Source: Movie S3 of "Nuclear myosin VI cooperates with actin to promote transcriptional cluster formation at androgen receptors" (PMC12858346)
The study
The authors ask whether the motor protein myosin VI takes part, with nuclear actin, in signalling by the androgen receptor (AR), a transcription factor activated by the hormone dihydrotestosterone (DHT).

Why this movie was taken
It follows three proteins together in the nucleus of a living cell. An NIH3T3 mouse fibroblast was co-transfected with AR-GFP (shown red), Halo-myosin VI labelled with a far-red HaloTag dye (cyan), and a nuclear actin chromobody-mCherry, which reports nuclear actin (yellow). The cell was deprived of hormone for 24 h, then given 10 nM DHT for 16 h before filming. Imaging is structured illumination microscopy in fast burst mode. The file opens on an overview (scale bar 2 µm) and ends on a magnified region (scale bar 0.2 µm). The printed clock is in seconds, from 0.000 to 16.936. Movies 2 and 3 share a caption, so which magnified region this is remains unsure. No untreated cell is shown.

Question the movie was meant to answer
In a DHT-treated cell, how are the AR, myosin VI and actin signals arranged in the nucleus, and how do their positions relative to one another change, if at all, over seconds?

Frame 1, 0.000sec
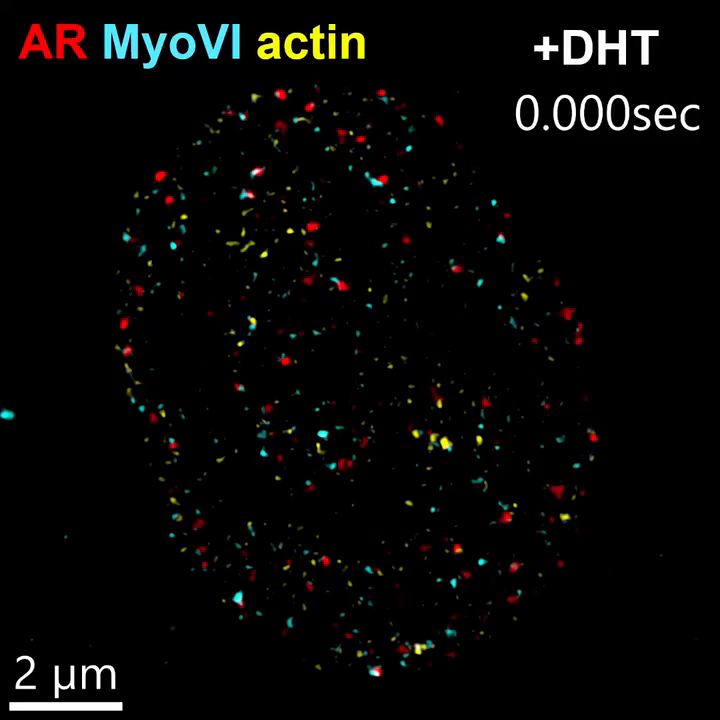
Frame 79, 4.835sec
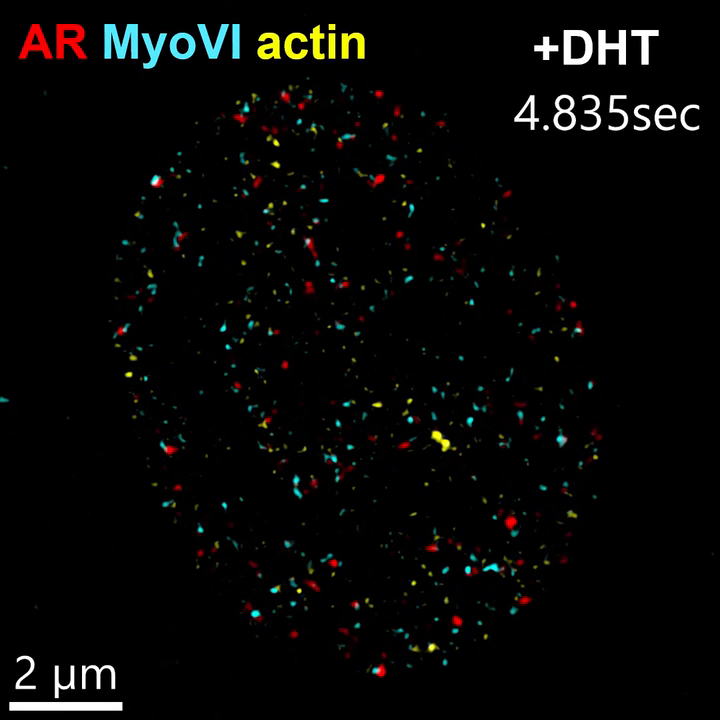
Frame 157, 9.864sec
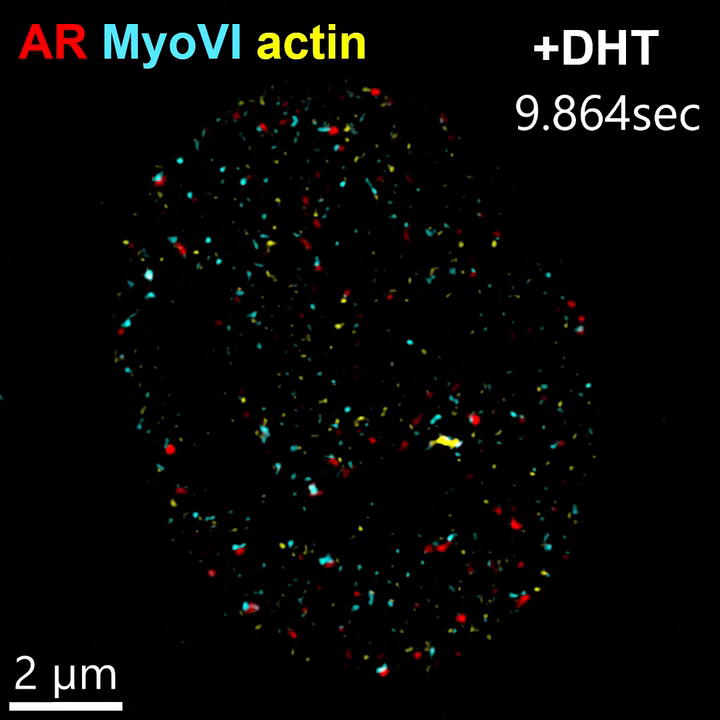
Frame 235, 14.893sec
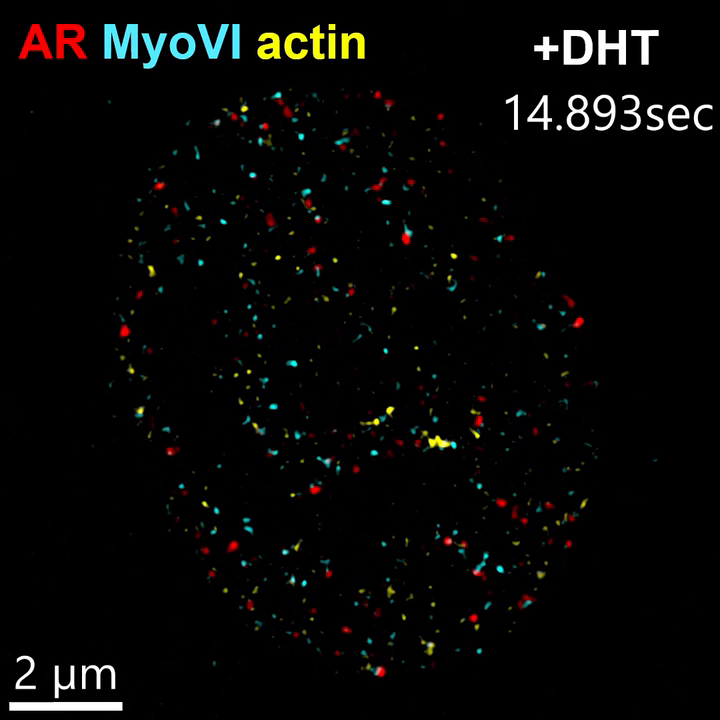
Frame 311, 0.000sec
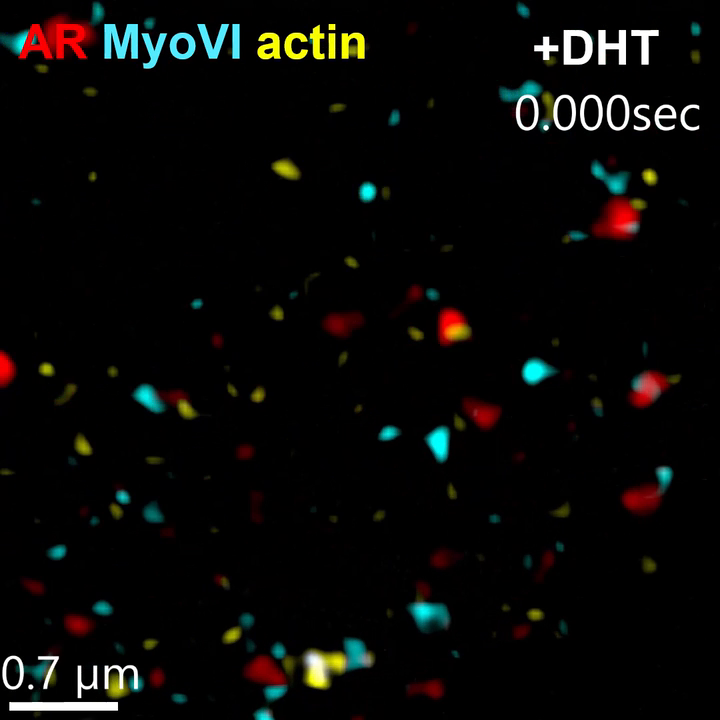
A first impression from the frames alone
AR foci associate with myosin VI well above chance but with actin barely at all. Measurements in the notes: about a third of AR foci have myosin VI within roughly 0.13 µm against about 9% for shifted positions, while AR-actin is about 9% against 6%. Pairing AR with myosin VI from about 8 s away still gives about 20%. This suggests a lasting shared neighbourhood plus a component tied to the moment. A motor that meets receptor without visible filaments fits cargo-tail binding or shared recruitment at chromatin sites better than a receptor-motor-filament chain (inference). The chromobody may miss short actin, so the weak actin association is less secure.

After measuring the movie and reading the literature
Receptor meets myosin VI more than actin
In both of the two hormone-treated cells filmed, spots of androgen receptor sit beside myosin VI spots several times more often than chance, as the paper reports, while in the one cell with actin labelled the weaker link to visible actin cannot say how the motor is attached.

What the movie cannot test comes first. There is no untreated cell, unrelated nuclear protein, mutant motor, second actin probe or raw channel, so how myosin VI is attached to the androgen receptor (AR) is untested here.

What is seen is that AR and myosin VI keep company in 2 of 2 hormone-treated cells. In this nucleus 39% of AR foci have a myosin VI focus within 0.13 µm, against 10% for points displaced by 0.3-0.5 µm. The excess is about fourfold (block bootstrap 3.6-4.4), steady through the recording and gone by about 0.3 µm. Myosin VI from 8 s away still gives 23%. The reader's numbers for this pair are right. In movie 1 the values are 22% against 0.65% at a high threshold. Movie 2 is this same nucleus.

The lasting part needs no special neighbourhood. AR foci are long-lived while most myosin VI correlation is lost within 2 s, and most long-lived AR sites have myosin VI nearby 30-50% of the time. Repeated short visits to stable receptor sites would explain both parts, though visits were not tracked singly.

The actin half, in 1 cell, is weaker. AR-actin is about twofold above chance (2.0, interval 1.3-2.6), so "barely at all" overstates it. Actin is drawn in yellow, sharing display channels with both partners, and compression creates false overlap. Under the harshest compression model AR-myosin clearly survives at the high threshold (real 5.3-fold, model 0.9). AR-actin survives there (2.2 against 1.1, few model hits) but not at the lower threshold (2.0 against 2.5). Edge-based, myosin-actin does not exceed artefact. In two author-chosen magnified regions actin is enriched at AR edges and scarce inside, so centre distances understate contact.

This undercuts the mechanistic reading. Myosin VI itself lies near visible actin as rarely as AR does (5.7% and 5.0%), so a low AR-actin score cannot separate tail binding from a receptor-motor-filament chain. The paper's other experiments lean the other way: removing the motor domain abolishes AR co-precipitation, and severing actin reduces myosin VI clusters. Direct tail binding is known for oestrogen receptor.

The paper already plots AR-myosin VI contact, without a chance baseline that I could find, and describes actin through chosen regions. What remains new is that baseline and a caution about the actin comparison.

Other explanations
1. Cargo-tail binding or shared chromatin recruitment without actin (the reader's reading). About 25%. For: AR-myosin exceeds AR-actin; the myosin VI tail binds oestrogen receptor through an LxxLL motif, and nuclear myosin VI was read as chromatin-bound (PMC5707354). Against: deleting the motor domain abolishes AR co-precipitation and TIP reverses proximity; Swinholide A reduces myosin VI clusters. Myosin VI is itself near visible actin as rarely as AR is (5.7% and 5.0%), so a low AR-actin score does not bear on the linkage. Untested by this movie.

2. Receptor-motor-filament chain with much actin unseen. About 35%. For: those perturbations; actin at AR rims in both zooms; actin more common near AR that has myosin (0.169 against 0.047), though crosstalk and crowding also produce this. Against: no direct evidence in the overview; myosin-actin excess is not above artefact edge-based.

3. Codec or colour crosstalk makes the AR-myosin excess. Below 5% as a full cause. For: reproduces edge overlap at threshold 50 in movie 3 and half of the movie 1 value at 50; movie 1 has residual cytoplasmic red. Against: threshold 80 in both cells and 110 in movie 1; the broad excess at 70-175 nm, where single-encoding controls are flat.

4. Generic crowding in interchromatin space. About 20%. For: all three pairs show some excess. Against: chance level is reached 0.3 µm away, and AR-myosin is clearly strongest at threshold 80. A finer territory cannot be excluded without an unrelated nuclear protein.

5. Registration error hiding AR-actin. Below 5%. All peaks lie at zero offset, but that sharp peak is codec-made; the broad centroids are shifted by at most about 37 nm, small against 0.13 µm.

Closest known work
Nearest: PMC12858346 (source, opened), same AR-myosin VI association, quantified but with no chance baseline that I found, and no actin frequency. Left as new: only a local chance baseline and a one-cell comparison with actin.

PMC5707354 (opened): myosin VI tail binds oestrogen receptor directly through LxxLL and cites earlier evidence of direct AR binding; reads nuclear myosin VI structures as not actin-based, perhaps chromatin-bound. Same idea as the reader's inference; differs in having no live AR foci.

PMC8924246 (opened): STORM of myosin VI and RNA Pol II, 15% and 22% of molecules colocalised; myosin VI clusters could be colocalised with actin, and Pol II organisation depends on myosin-actin interaction. Same kind of partial cluster association; different partner.

PMC11549082 (title and abstract opening only): nuclear actin assembly and Pol II clustering.

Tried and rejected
- Raw pixel correlation: its narrow square peaks at zero shift are codec chroma artefacts.
- Threshold 50 edge overlap: the harshest codec model reproduces it. Threshold 50 in movie 1: the model gives 16% of the 30%.
- Movie 2 as a replicate: same recording.
- First movie 1 nuclear mask included cytoplasm; redrawn.
- A few persistent sites driving the result: myosin fraction is 0.52 at long-lived AR sites and 0.55 elsewhere.
- Actin more common away from long-lived AR sites (0.324 against 0.136): threshold 25, where ghosts make false AR foci, not interpreted.
- "Myosin-actin cannot be told from artefact", from my first draft: true edge-based, not centre-based at threshold 80; narrowed.
- Checks gave no output; redone as 13, and as 38 with 39.

